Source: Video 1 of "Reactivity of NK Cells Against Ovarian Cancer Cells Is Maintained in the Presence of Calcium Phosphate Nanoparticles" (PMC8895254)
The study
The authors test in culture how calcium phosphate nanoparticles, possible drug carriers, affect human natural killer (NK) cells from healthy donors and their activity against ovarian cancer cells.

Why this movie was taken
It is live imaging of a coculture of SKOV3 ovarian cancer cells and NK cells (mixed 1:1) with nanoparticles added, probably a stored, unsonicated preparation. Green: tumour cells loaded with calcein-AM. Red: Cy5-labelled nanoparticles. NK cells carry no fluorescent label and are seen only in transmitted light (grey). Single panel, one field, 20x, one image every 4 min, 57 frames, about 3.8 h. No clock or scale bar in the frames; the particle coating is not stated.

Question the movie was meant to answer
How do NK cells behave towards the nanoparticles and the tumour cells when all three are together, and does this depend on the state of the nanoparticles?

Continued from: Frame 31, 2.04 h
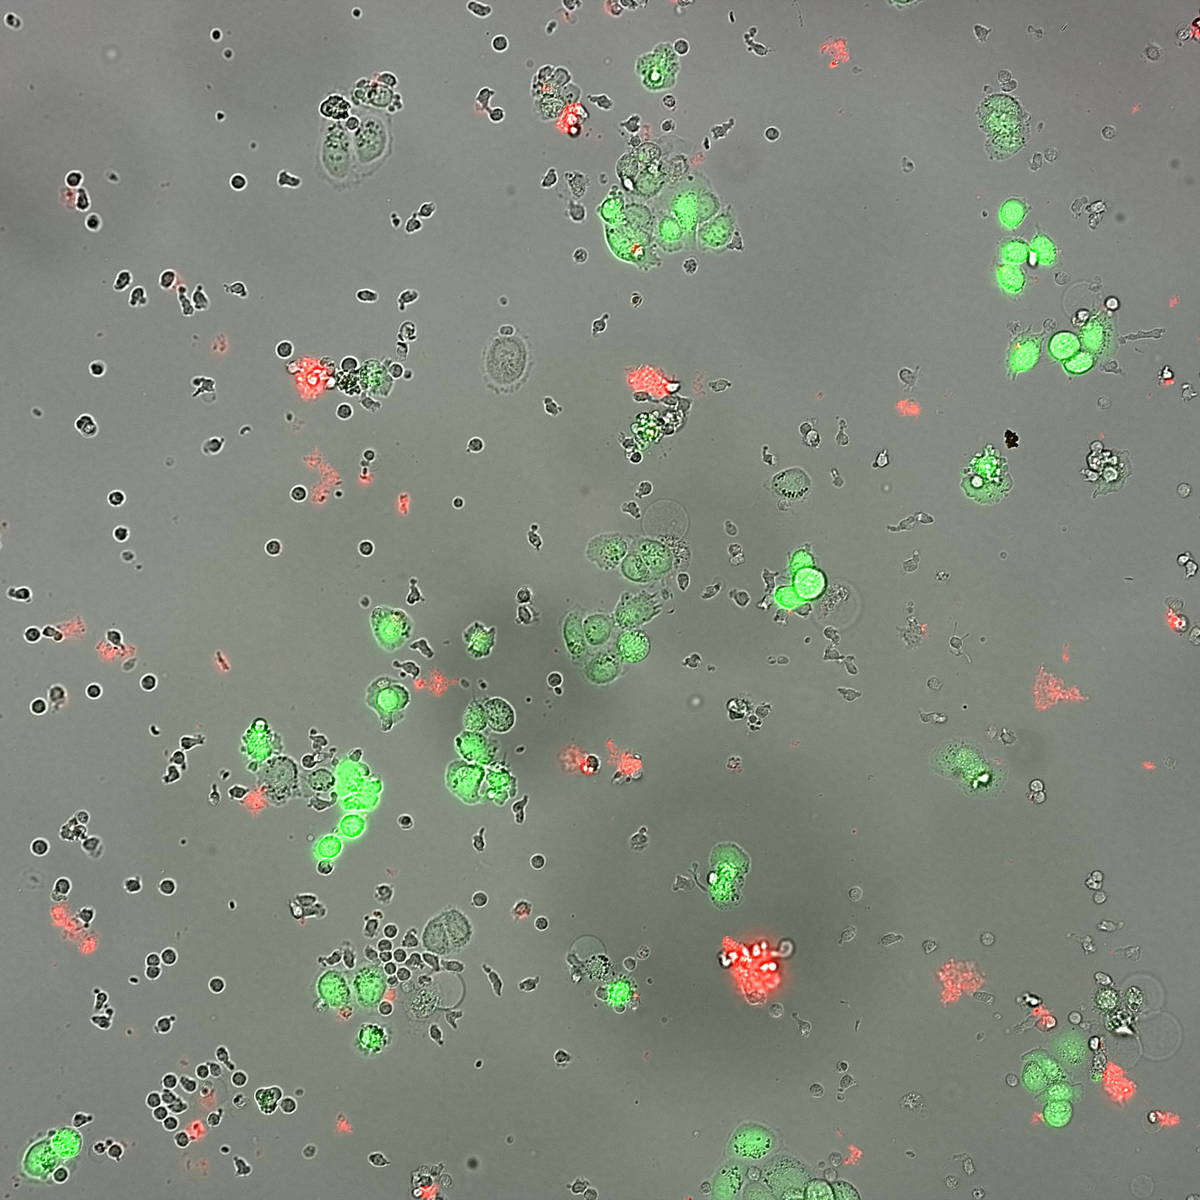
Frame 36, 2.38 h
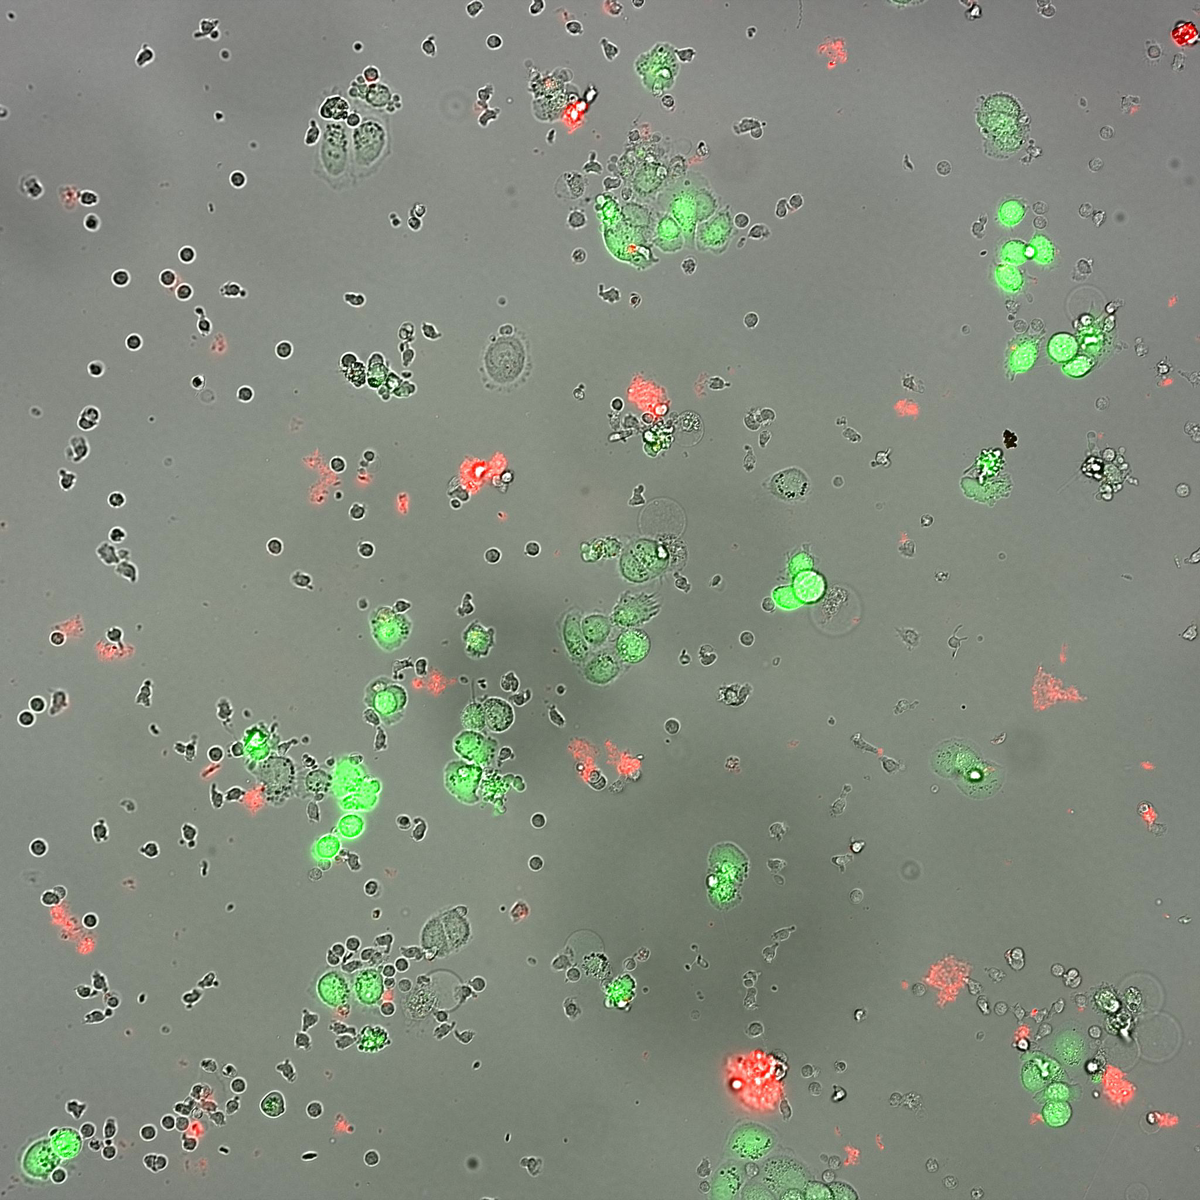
NK cells are still moving aggregates from one tumour group to another. The largest clump advances two to three NK-cell widths per four minutes, with NK cells on its rim, reaches the edge of the bottom tumour group by 2.31 h and stops. The faster free NK cells here cover similar distances, so this steady pace is easier to explain by traction than its earlier jumps. The left clump lingers beside a dim, granular SKOV3 cell, passes across it, then leaves at five to eight widths per four minutes with NK cells at its edges. It leaves that dying cell behind, and flow may have added to its speed. Several other clumps stay put.

Dying tumour cells are also breaking up, mostly with their dye still inside. A spread cell in the central island, a bright cell at the left edge of the upper island and the surviving partner of the abandoned pair all shrink into dye-holding lumps, probably by apoptosis. The dim cells atop the upper island disintegrate among NK cells, and the dim cell at right that had retracted falls into fragments. No large clump touches most of these, so NK killing remains the likeliest cause; the abandoned partner was earlier overlapped by the largest clump, so a delayed particle effect is not excluded there. In the lower-right group an NK cell climbs over a SKOV3 cell that keeps its calcein, so that contact has not become a visible kill.

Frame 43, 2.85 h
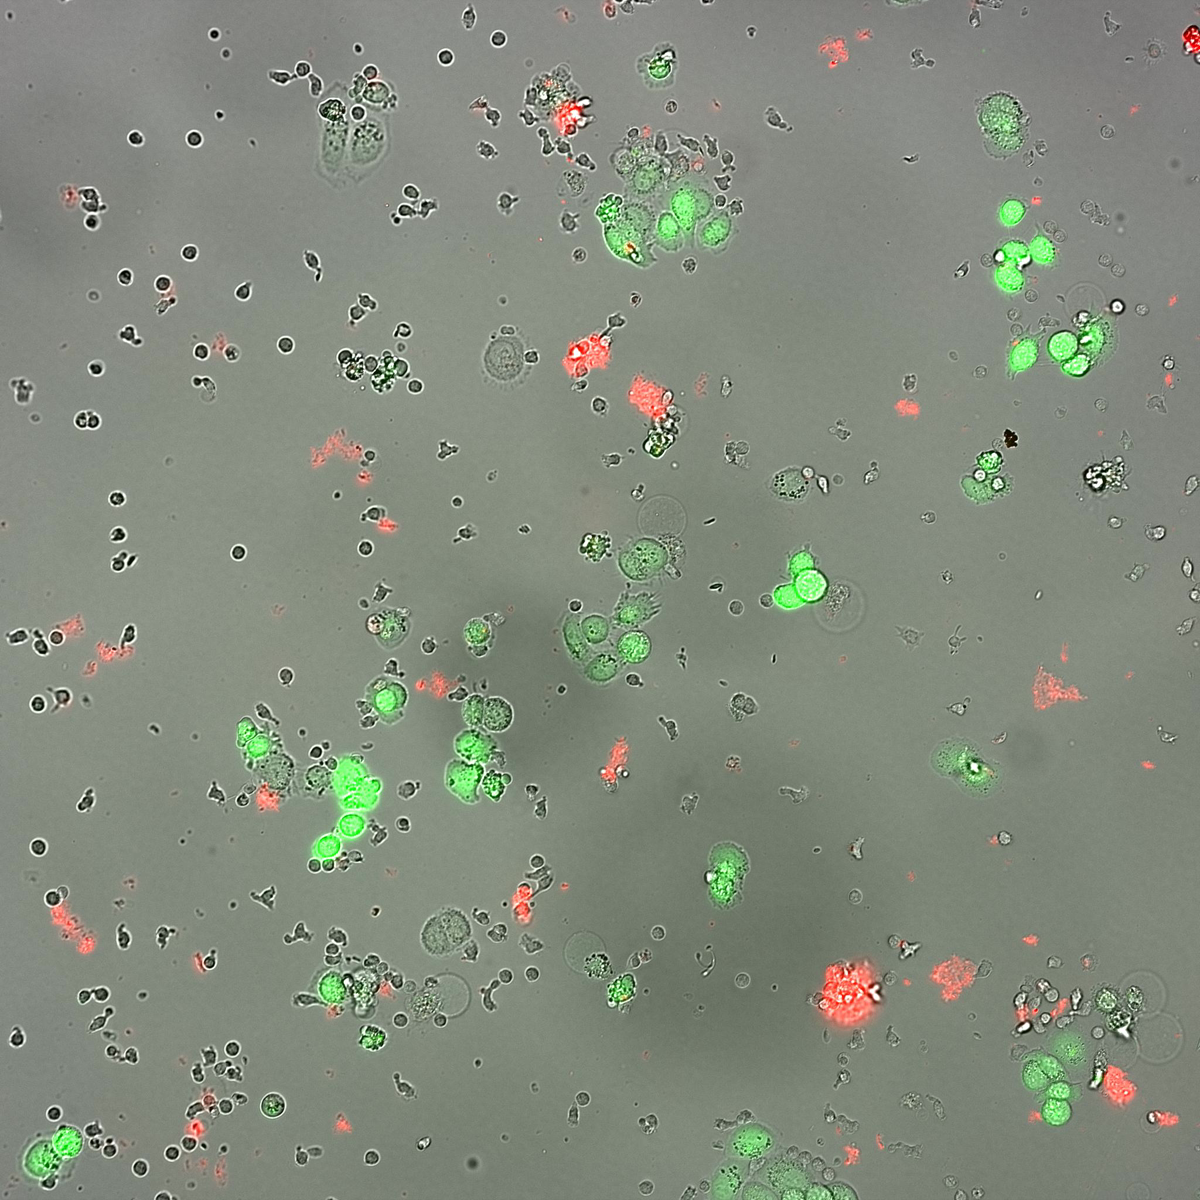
NK cells keep redistributing aggregates while killing continues. The two-part aggregate near the centre comes apart: one half stays put and lengthens with an NK cell at its end, while the other leaves with an NK cell attached. That half covers about seven NK-cell widths by 2.58 h, meets a small NK-associated clump by 2.65 h, apparently merges with it and then slows as more NK cells gather. The left clump reverses, pauses, reaches a dim spread SKOV3 cell, pauses again and moves on. Such pauses and reversals argue against steady flow, though flow may assist the jumps. The largest clump leaves the bottom group mostly at one to two NK-cell widths per four minutes, an ordinary crawling pace, with one quicker move of about four.

One SKOV3 cell left of the central island loses most of its calcein between 2.44 and 2.51 h, probably by perforin damage. One of the lower-left pair, crowded by NK cells, takes a slower route: it blebs while still holding dye at 2.44 h, then loses most of it between 2.58 and 2.65 h. An apoptosis-like phase thus comes before membrane failure in the same cell, as expected if granzymes or death receptors act first, or if repeated hits add up. Its partner stays bright. Small Cy5 signals lie near both dying cells.

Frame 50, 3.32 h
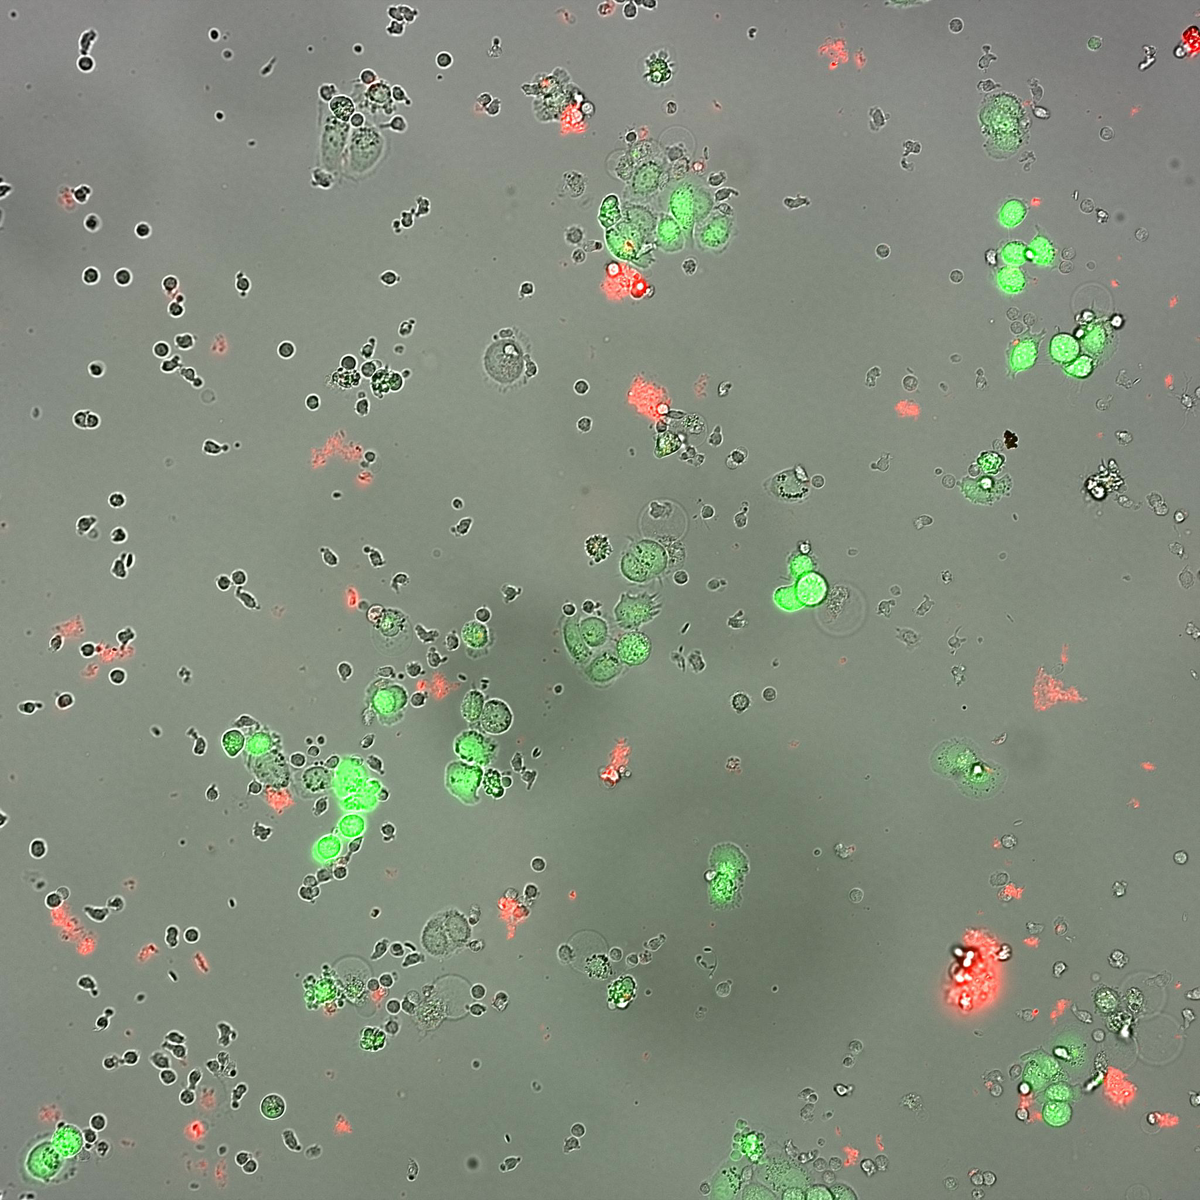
NK cells are enlarging the aggregate they carry. The largest clump shifts little until 3.12 h, while NK cells change position around its rim. It then covers about six NK-cell widths in four minutes and runs into a neighbouring clump that had stayed put. The two join by 3.19 h and move on together by 3.32 h with NK cells between and over them. Adhesion of the particles and NK traction would explain this, though the jump is again fast for crawling. The left clump, with NK cells attached, reaches the upper island by 2.92 h and then stays there; the tumour cell it touches keeps its dye.

Tumour death now looks more apoptotic. The surviving partner in the lower-left pair becomes lumpy, as do an isolated SKOV3 cell near the top and one in the bottom group. All three shrink while holding calcein, so their membranes are probably intact; granzyme or death-receptor signalling is plausible. The largest clump visited the bottom group earlier, so a delayed particle effect there is not excluded.

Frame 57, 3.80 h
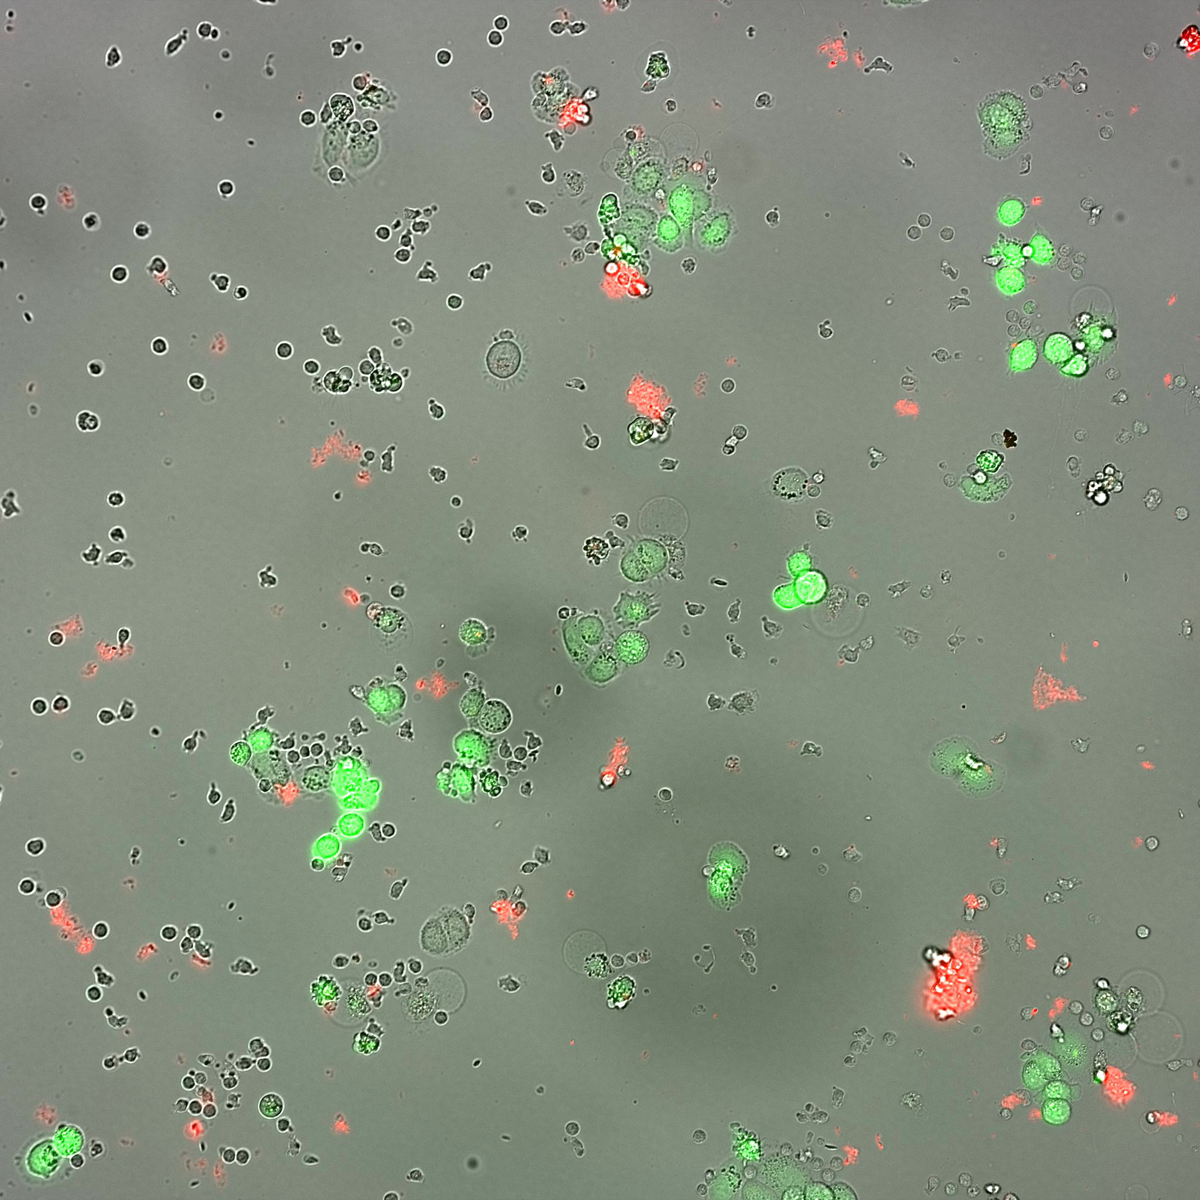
NK cells now pull the largest aggregate back and forth more than they carry it. It shifts by at most about three NK-cell widths at a time, left, down, then back up, and lengthens while NK cells regroup along one side. Opposed traction on a deformable load, probably with part of it held to the dish, would explain the small net movement. A small NK-associated clump approaches by 3.39 h but stays separate. Most other clumps stay put while free NK cells keep crawling, so particle contact has not immobilised the whole NK population.

Tumour death continues in an apoptosis-like form. One cell in the upper-right quartet and one in the lower-central group turn lumpy, holding calcein. The SKOV3 cell against the left clump also condenses into dye-holding lumps; with NK cells and particles both touching it, their effects cannot be separated. Killing thus probably continues alongside hauling, but whether particles alter its rate needs a particle-free control.

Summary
NK cells crawled throughout, by actin-driven motility as known from other work, and did two things in parallel: they attacked SKOV3 cells and moved nanoparticle aggregates. From 0.14 h, NK cells dragged clumps, probably by adhering to them and pulling with actomyosin. They stretched and split one at 1.02–1.09 h, merged others at 1.22–1.70 h, and carried the largest into a second clump by 3.19 h. One NK-bearing clump even moved together with a dead tumour cell (1.29–1.42 h). Activated NK cells elsewhere have been seen dragging attached target cells [PMC3945532]. Traction fits the slow moves, pauses and thin straight links. Moves of six or more NK-cell widths in four minutes far exceed reported mean speeds for directed NK crawling, about 2.5–3 µm/min [PMC4170134], so something else, such as local flow or sudden release of tension, may add to them.

NK-contacted SKOV3 cells died one by one, in two overlapping forms. Some lost calcein abruptly and swelled clear blebs, suggesting perforin-type membrane failure (0.20, 0.41–0.68, 1.09, 1.22 and 2.51 h). Others beaded and shrank into lumps that held dye, resembling apoptosis, from as early as 0.41 h and more often after 2 h. Many tumour cells, including some touched by aggregates, remained bright at 3.80 h. Unattacked cells lost little dye, so bleaching does not explain the losses.

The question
The movie answers partly. It clearly shows many NK cells associating with aggregates and rearranging them: a link shortens at 1.15–1.22 h, NK-bearing parts separate at 1.29–1.42 h, and clumps are swept together at 1.49–1.70 h. Several clumps without obvious NK cells stay put to 3.80 h. Active seeking is not established, since chance contact followed by adhesion would look similar. NK cells still contact and probably kill tumour cells, while tumour cells left by clumps often keep calcein. On particle state, the paper's other movie, probably the sonicated preparation judging by its small scattered particles, shows a clear difference: about one in fifty mid-sized clumps there shifts more than half an NK-cell width between frames, against about one in five here, although NK cells move and gather on tumour islands. This supports an effect of aggregation on hauling, but rests on one field each, with fewer NK cells visible there and inferred file identities. Any change in killing rate needs a particle-free control.

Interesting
1. SKOV3 cells died by dye loss with ballooning or by dye-holding fragmentation. One cell of the lower-left pair did both in turn, blebbing at 2.44 h and losing dye by 2.65 h. A switch from granzyme B to death receptors during serial killing has been reported elsewhere (work cited in PMC9388638), and lumpy deaths do predominate late here, but their early start at 0.41 h means a switch over time is only weakly supported. Caspase and membrane-integrity dyes, with perforin or FasL/TRAIL blockade, would test it.

2. Low calcein need not mean death, nor does it protect. The isolated spread cell left of the upper island, dim from the start, stayed unfragmented to 3.80 h, though it rounded up, whereas dim spread cells at right condensed and fragmented among NK cells. Poor loading or transporter efflux is possible. I am sure of the persistence, not its cause. Efflux inhibitors and a constitutive fluorescent protein would help.

3. NK cells on the largest aggregate regrouped and pulled it back and forth after 3.32 h. Aggregates may act as deformable adhesive platforms that occupy some NK cells. I am moderately confident of traction, unsure of any cost to killing. Tracking labelled NK cells, integrin or myosin inhibition, and cell-free flow controls would test this.

